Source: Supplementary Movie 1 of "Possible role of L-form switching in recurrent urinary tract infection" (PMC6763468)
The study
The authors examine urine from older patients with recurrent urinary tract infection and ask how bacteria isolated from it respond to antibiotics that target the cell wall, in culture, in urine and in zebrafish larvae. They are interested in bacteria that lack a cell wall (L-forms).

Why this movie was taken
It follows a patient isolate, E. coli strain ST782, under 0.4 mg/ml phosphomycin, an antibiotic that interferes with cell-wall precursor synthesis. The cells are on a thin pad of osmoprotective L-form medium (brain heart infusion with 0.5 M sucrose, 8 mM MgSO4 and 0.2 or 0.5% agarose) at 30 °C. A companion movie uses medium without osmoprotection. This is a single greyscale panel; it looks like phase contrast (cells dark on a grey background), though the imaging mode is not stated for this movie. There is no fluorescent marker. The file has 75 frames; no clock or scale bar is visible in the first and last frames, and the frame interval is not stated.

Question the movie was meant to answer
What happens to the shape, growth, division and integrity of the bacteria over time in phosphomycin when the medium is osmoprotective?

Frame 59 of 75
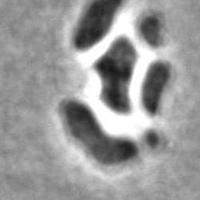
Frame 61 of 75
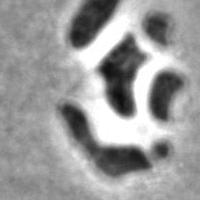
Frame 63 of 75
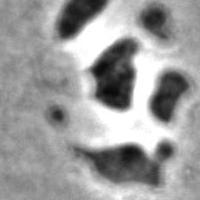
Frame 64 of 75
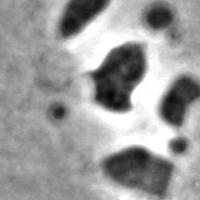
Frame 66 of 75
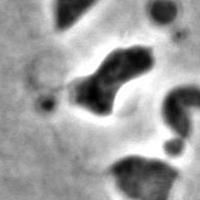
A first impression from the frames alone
A nearly empty, cell-sized compartment appears next to a growing cell although no cell has been lost. Seen: a grey bulge interrupts the bright surround at the inner cell's corner from about frame 58. A faint ring stands there by frames 60-61, looks larger by frame 64, then persists to the end at about the same size without darkening. The inner cell stays dense throughout, so the ring is not the ghost of a lysed cell. Established: beta-lactam- and phosphomycin-treated E. coli can lift outer membrane away from the cytoplasm. Inference: the ring may be a shed outer-membrane balloon, or a cast-off envelope including wall remnants, made of membrane surplus and little cytoplasm. If so, some surplus membrane leaves as empty compartments rather than as offspring. A pad imprint or out-of-focus feature remains possible.

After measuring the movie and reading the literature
Empty-looking balloon appears beside a living wall-less bacterium
Beside one growing bacterium that was losing its cell wall, a pale balloon about 2 micrometres wide appeared at the cell's corner; it is probably loosened outer membrane, a kind of change already known, but nothing in the movie labels what it is made of.

An E. coli cell in fosfomycin and sucrose loses its wall and becomes an irregular L-form. The decisive test, a label for outer membrane, inner membrane or periplasm, cannot be run on this movie, so what the ring is made of remains inference.

The ring itself is real: one ring, beside one cell. It shows as a bite in the bright surround at frame 58 and a closed outline by frames 59-60. Circle fits lock on the whole ring in 10 of 17 frames, scoring 0.85-1.52 against 0.47-0.71 in 14 blank-pad fits; in the other seven they catch sub-features with similar scores. Growth from about 1.8 to 2.5 um, using the paper's scale bar, is therefore partly judged by eye. 

The first reader asked whether it moves with pad texture. It does not: with the pad registered it travels 37 pixels left between frames 60 and 74, and the cell's corner 39. Yet vertically the ring goes up while the corner goes down. The gap between rim and corner stays at 12-21 pixels, so the ring swings round the corner; a tether fits, and so does simple pushing. Pad texture vanishes under the ring, but also in the neighbouring patch. A thread is visible at frames 64-69, by eye. No visible cell was sacrificed: the inner cell doubles in area over frames 57-69, and total dark area rises through frame 64. The interior stays pale; a dark arc on the rim at frames 63-66 was not mentioned.

The best reading, about 60%, is outer membrane lifted off the living cell. The same cell carries other pale bulges, and attached pale blisters occur on intact cells in 2 of 5 other movies. The standing-off form occurs in 0 of 5. Movie 3 shows that pale discs can also grow from burst cells. A nearly empty double-membrane bleb, or a film edge, is not excluded. Complete shedding, membrane surplus and wall remnants were not shown.

The paper reports the general phenomenon in urine samples, pale crescents probably from separated membranes (Fig. 2e, f). The ring is faintly printed in Fig. 4a but not discussed in the passages read. The nearest other study documents enlarged periplasmic space in E. coli converting with fosfomycin and other drugs; another notes DNA-free vesicles and stalks in stable L-forms. What is left as new is one unlabelled time course of a standing-off compartment appearing beside a cell that did not lyse: a modest new case of known behaviour.

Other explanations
1. Double-membrane L-form bleb with little cytoplasm, i.e. nearly empty offspring (about 15%). Phase contrast cannot separate it from outer membrane alone.
2. Edge of a liquid film or cavity lifted by the thickening cells (about 12%). For: it starts at the rim of the bright surround, other faint lines appear there, texture is lost outside it too. Against: round closed outline, persists while travelling, thread to the corner.
3. Ghost or remnant of a lysed bleb (about 8%). For: in Movie 3 a pale disc grows out of debris after a cell bursts (frames 36-46). Against: every segmented dark body is accounted for at frames 57-64 and total area rises. A bleb too small to segment is not excluded.
4. Pad imprint, dirt or fixed optical feature (about 5%). Against: not seen before frame 58, and moves about 40 px over registered pad.

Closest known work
PMC7991099 (passages opened) is nearest: E. coli turning into L-forms with penicillin G, cefsulodin or fosfomycin, with enlarged (in tall chambers 'vast') periplasmic space inside the outer membrane. Same: pale compartment between membranes, fosfomycin. Differs: attached periplasm; no tethered standing-off ring in passages read.
PMC6763468 (source, opened): pale crescents as membrane separation. Differs: not followed as a standing-off body.
PMC13074047 (passages opened): stable E. coli L-forms with membrane segments, stalks joining cells and DNA-free structures; concludes that L-forms could make nucleic acid-less vesicles. Same: empty compartments and stalks. Differs: long-adapted strains, no birth from a growing cell.
PMC4244569 (passages opened): fosfomycin E. coli L-forms divide by blebbing and tubulation; no outer-membrane balloon in passages read.
PMC9603335 (passages opened): meropenem E. coli L-forms; intracellular vesicles only.
PMC5123018 (abstract opening only): Listeria external vesicles transiently linked to the mother; Gram-positive.
Left as new: one time course of the birth of a standing-off pale compartment beside a cell that did not lyse.

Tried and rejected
Pad-fixed feature: disfavoured by registration to pad texture. Ghost of a visible cell: disfavoured by area bookkeeping. Rigid motion with the cell: rejected, because vertical motions are opposite. Texture loss as ring-specific evidence: dropped, because the neighbouring patch lost texture too. First ring detector: discarded, replaced by a ridge fit that excludes cells, itself whole-ring in only 10 of 17 frames. Thread judged by eye only. Labels: cannot be run on this movie.

